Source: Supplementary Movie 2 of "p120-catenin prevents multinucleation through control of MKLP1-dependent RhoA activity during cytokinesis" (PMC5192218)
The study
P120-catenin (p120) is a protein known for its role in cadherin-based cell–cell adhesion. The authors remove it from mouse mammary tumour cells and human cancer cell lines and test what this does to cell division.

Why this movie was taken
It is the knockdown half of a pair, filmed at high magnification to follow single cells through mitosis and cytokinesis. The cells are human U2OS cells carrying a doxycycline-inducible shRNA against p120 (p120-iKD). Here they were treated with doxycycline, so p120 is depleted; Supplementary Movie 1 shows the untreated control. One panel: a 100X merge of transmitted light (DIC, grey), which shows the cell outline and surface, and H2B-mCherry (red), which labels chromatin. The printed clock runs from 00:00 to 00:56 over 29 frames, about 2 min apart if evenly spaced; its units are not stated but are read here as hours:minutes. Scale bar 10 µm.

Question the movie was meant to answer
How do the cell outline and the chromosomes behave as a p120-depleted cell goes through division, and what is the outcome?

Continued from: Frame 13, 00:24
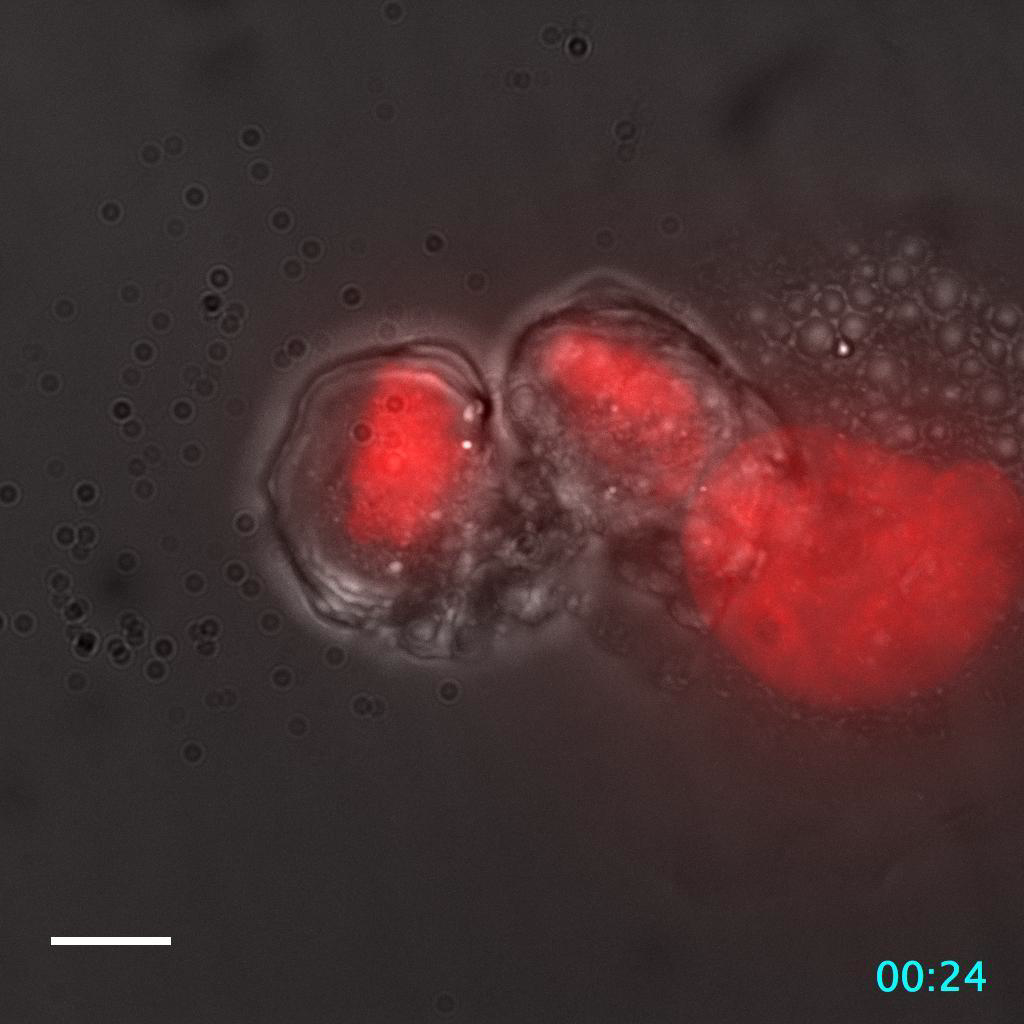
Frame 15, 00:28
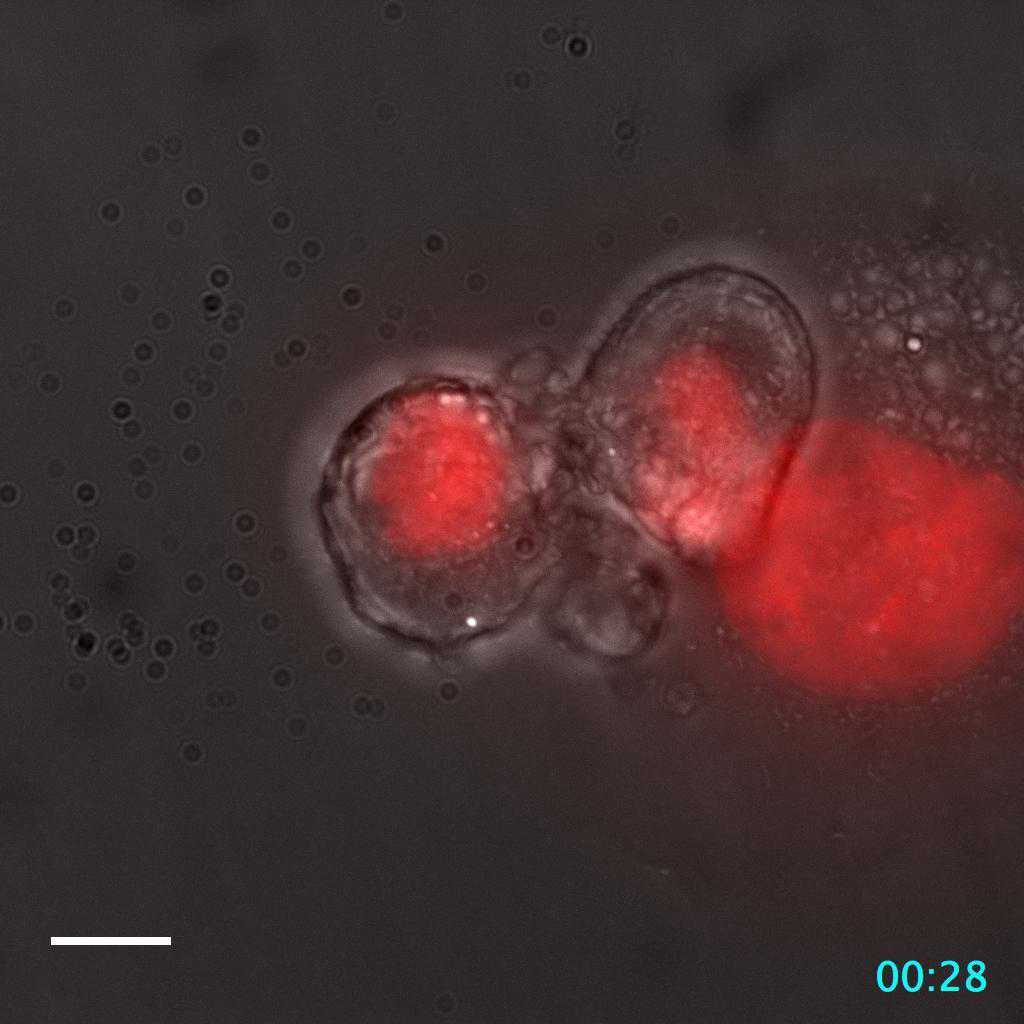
The furrow is narrowing the connection from both flanks, while cortical instability continues in the neighbour-side half. By 00:26 this half had thrown out a clear bulge about 16 µm across, crowding its chromatin to the opposite side over the neighbour's nucleus. Two minutes later, granular cytoplasm and chromatin have moved back into the bulge, making a smoother oval. The cortex probably re-formed around the bulge and became the new cell boundary, rather than simply pulling it back.

The other half has rounded up with only a slightly crinkled edge, and the flank that lagged at 00:24 now has a distinct cleft. A bleb about 9 µm wide persists there, so pressure is still escaping beside the furrow. Granular material, possibly a neck with overlapping blebs, still spans the gap, so abscission cannot be inferred.

The sister sets are now about 22 µm apart with no visible chromatin bridge. Overlap with the neighbour's nucleus leaves decondensation unresolved.

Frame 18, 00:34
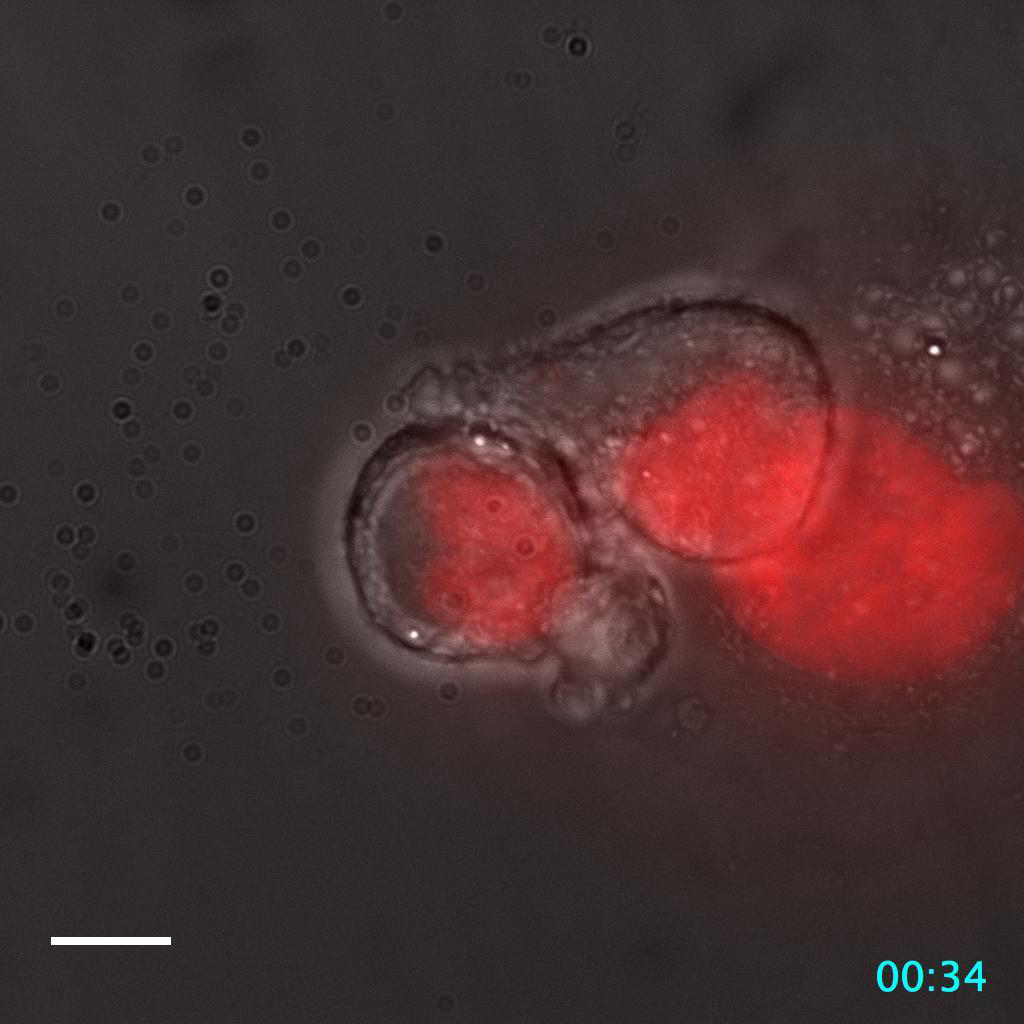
The daughter nuclei are probably rebuilding while the cortex stays restless and cytokinesis unresolved. Both H2B-mCherry masses have enlarged: the one away from the neighbour from about 11 by 13 µm to 13 by 15 µm, with an indented edge, while the neighbour-side mass has filled out from a bent shape into a smooth oval. This favours real decondensation over the tilt or defocus left open earlier. Their separation has stalled at about 21 µm, so spindle elongation has probably ended. A faint H2B-positive speck lies apart, in the neighbour-side half; it may be a stray chromosome.

That half has spread back along the flank opposite the large bleb, filling the cleft seen at 00:28 and lapping beside or over its sister. This could be furrow regression, or a lobe overlying a neck that remains closed: a dark, curved boundary still separates the halves. Across the equator, the bleb crumpled by 00:32, then rounded up again, so pressure cycles continue, now mainly beside the furrow.

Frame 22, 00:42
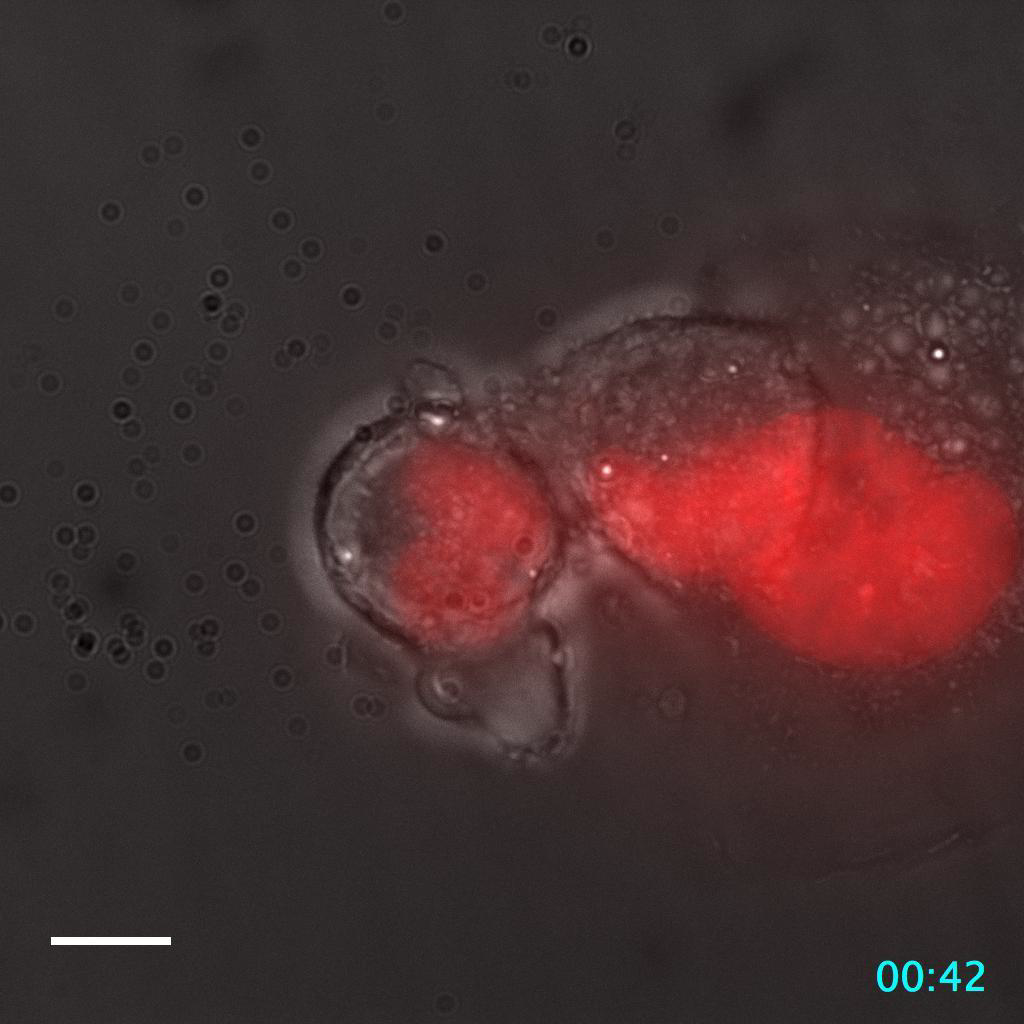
The two daughters are holding their separate outlines, and the neighbour-side one is probably starting to respread. Its steep oval rim has flattened and faded, and its nucleus has lengthened and tapered toward its sister, as expected if cortical tension is easing and adhesions are re-forming, although part of that nucleus is hidden by overlap with the neighbour's.

The other daughter stays round, about 20 µm across, and still blebs. The bulge beside the furrow crumpled, then swelled again with clear fluid to about 12 µm, while its base moved onto this daughter's flank. It probably belongs to this daughter, and its departure exposes an open cleft. Its nucleus has meanwhile become bilobed: the indentation facing away from the sister deepened to about 4 µm by 00:36–00:38, perhaps because the reforming nucleus curves around the spindle pole, and is shallower but still clear now.

That weakens the regression reading at 00:34: the nuclei remain about 20 µm apart instead of drifting together. However, granular cytoplasm still laps the opposite flank, so a hidden bridge remains possible. The faint H2B-positive speck persists close to the narrowing, apart from both nuclei and shifting with the cytoplasm, which supports a small stray piece of chromatin, possibly a micronucleus.

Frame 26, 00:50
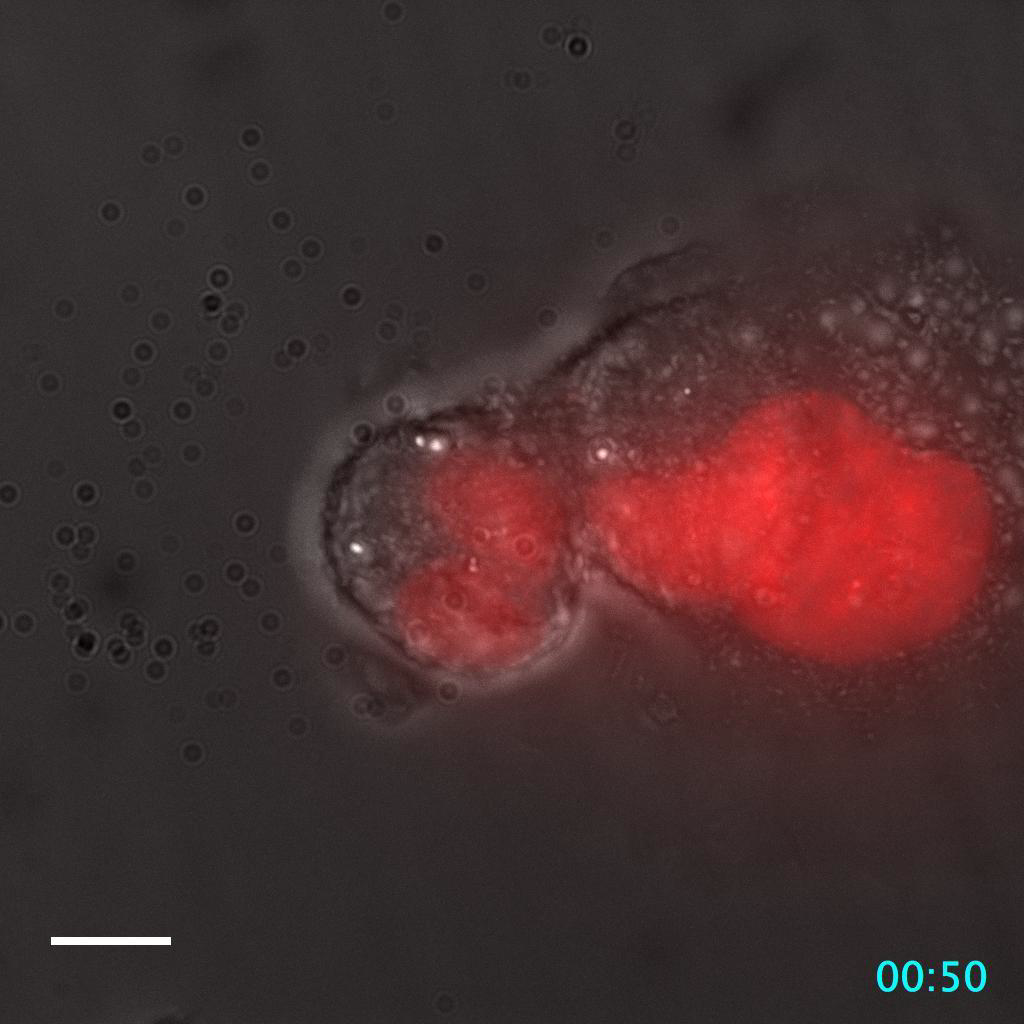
The partition between the daughters has become harder to see, so late furrow regression stays possible, though the change is only one frame old. Until 00:46 the round daughter kept a curved dark rim facing its sister. At 00:48 that interface had flattened into a nearly straight dark boundary running from one flank to the other, as when two daughters press against each other. By 00:50 it has faded along the flank opposite the cleft, where granular cytoplasm appears continuous and the outer margin runs almost straight from one half to the other. A persistent cytoplasmic bridge reopening would explain this, but so would respreading daughters overlapping across a closed neck. The cleft on the other flank remains, and about 2 µm separates the nuclei, so fusion is unproven.

Cortical cycling continued as well: the large bleb crumpled by 00:46, partly refilled by 00:48, then was reabsorbed, leaving a smoother margin there. Contractility may be subsiding, though a wrinkled bulge has appeared on the sister.

The round daughter's bilobed nucleus looked almost unindented at 00:48 and is deeply cleft again now. A change this quick suggests one indented nucleus turning or being squeezed; separate nuclei cannot be excluded.

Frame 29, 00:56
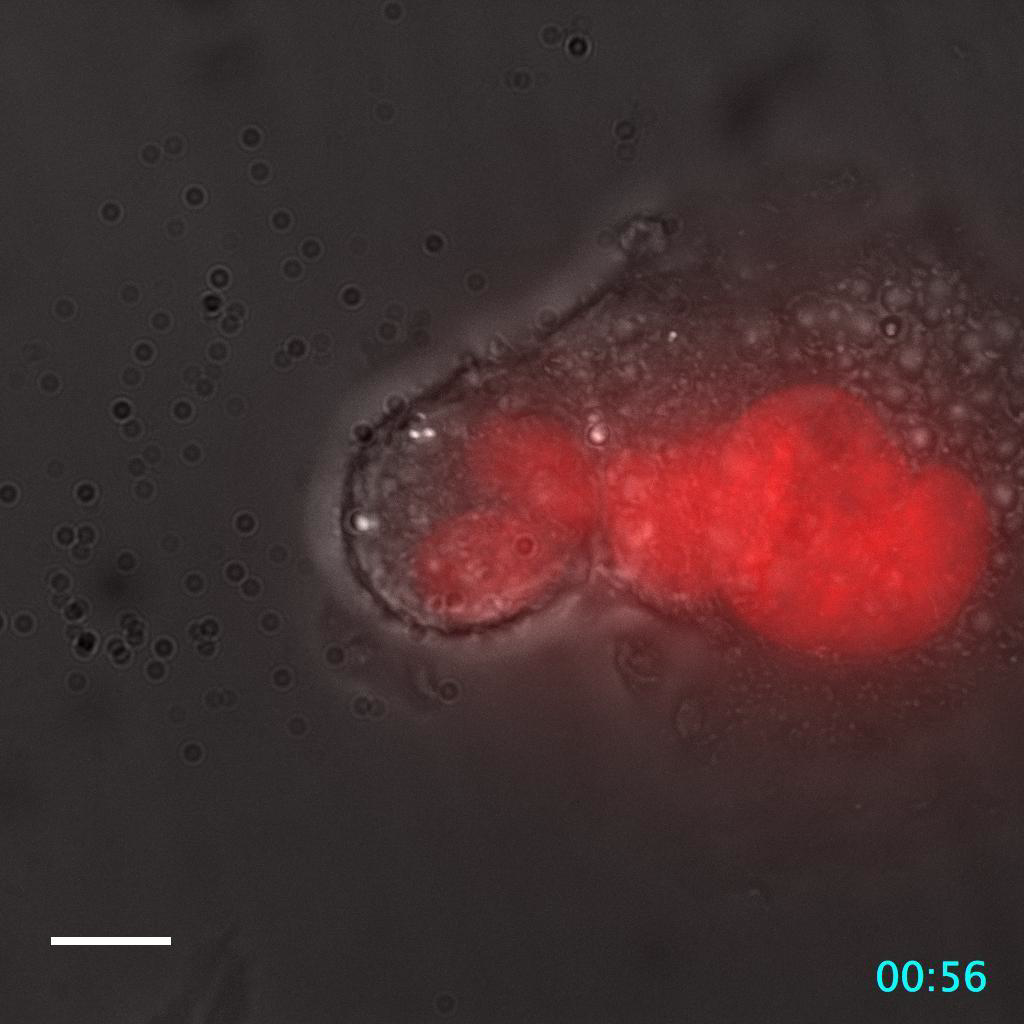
The two halves are drawing together as the movie ends, but a boundary still divides them, so failed cytokinesis is possible and unproven. At 00:52 two fine, closely spaced lines crossed the interface from one flank to the opposite cleft, as two apposed membranes would, so the fading at 00:50 was not a lasting loss of the partition. By 00:54 a clear notch parted the halves on that flank. Within the next 2 min it filled, leaving one nearly straight, wrinkled margin, while the opposite cleft became shallower. A reopening bridge would explain this, but so would respreading cytoplasm overlapping a closed neck; the boundary is now distinct only near the cleft. The nuclei lie about 1–2 µm apart, but daughter nuclei also approach each other as the untreated cell in Supplementary Movie 1 respreads, so nearness alone does not show fusion.

A shallow bleb rose beside the notch at 00:54 and was gone by 00:56, so contractility is still cycling weakly. The round half's nuclear lobes appear joined on the sister-facing side, favouring one indented nucleus, and the faint H2B-positive speck is still separate.

Overall, chromosomes separated and a furrow formed, but the cortex was unstable from anaphase onward. The untreated cell instead narrowed to a thin bridge about 6 min after its sister sets parted and was respreading about 6 min later. p120 loss may have left RhoA activity poorly confined to the equator. A binucleate outcome is plausible; it needs longer imaging.

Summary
A dividing cell must confine contraction to its equator while its poles stay calm. RhoA, activated by spindle midzone signals, drives actomyosin there. This p120-depleted cell rounded normally, and its chromosomes gathered from a clumped mass (00:00) into a band (00:06–00:10). Large clear blebs erupted at 00:14, and two chromatin sets and an uneven furrow were visible by 00:16. The poles then took turns swelling and collapsing, probably as cortical contraction pushed cytoplasm through the open equator. At 00:18 both chromatin sets lay in one swollen half. By 00:22 a constriction lay between them, and they reached about 22 µm apart by 00:28. The chromatin masses enlarged and dimmed by 00:34, probably as nuclei re-formed, while blebs kept cycling beside the furrow. From 00:42 the neighbour-side half flattened, as in respreading. A straight boundary spanned the two halves at 00:48, faded at 00:50, returned as a double line at 00:52 and was distinct only near the cleft by 00:56, when the nuclei lay about 1–2 µm apart along a shared, nearly straight margin.

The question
The movie answers this partly. Chromosomes gathered and segregated into two sets without a visible bridge (00:06–00:28), whereas the outline became violently unstable from anaphase, with large blebs and cytoplasm shifting between halves (00:14–00:28) and weaker cycling to the end. The untreated cell in Supplementary Movie 1 shows only brief wrinkling and small blebs, reaches a thin bridge about 6 min after its sister sets part, and is respreading about 6 min after that. The main difference is therefore cortical, which fits poorly confined RhoA–myosin activity. Neither is imaged here, but in the p120-depleted cell of Supplementary Movie 4 high RhoA activity switches sides within 5 min and the two halves reunite. In this cell the outcome is unresolved: the filled notch at 00:56 would fit failed cytokinesis and a binucleate cell, but the double line at 00:52 and remaining boundary fit apposed daughters, and nuclei also draw closer in the untreated cell. One cell per condition cannot establish cause; that needs many cells and re-expression of p120.

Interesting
1. Both chromatin sets were swept into one half at 00:18, yet a constriction separated them by 00:22. Midzone signals may re-centre a displaced furrow; moderately sure, since cytoplasmic flow could have moved the chromatin instead. Imaging anillin, a RhoA sensor and microtubules would show whether the ring moves, and mild ROCK inhibition whether contractility drives the swings.

2. The round half's chromatin went from a compact bar (00:22) to an indented mass (00:32–00:34) and a deeply bilobed nucleus (00:36–00:38), with the indentation facing away from the sister. One untreated daughter in Supplementary Movie 1 has a shallower indentation on the same side, so the nucleus may normally re-form curved around the spindle pole, with cortical squeezing deepening it; low confidence. Lamin and centrosome imaging in three dimensions, with and without blebbistatin, would test this.

3. A faint H2B-positive speck, apart from both nuclei and near the narrowing, can be followed from 00:30 to 00:56. It could be a stray chromosome fragment or micronucleus, although fluorescent debris moving with the cytoplasm is possible; low confidence. A DNA dye, centromere and lamin labels, and comparison of micronucleus frequency with and without doxycycline, would distinguish these.

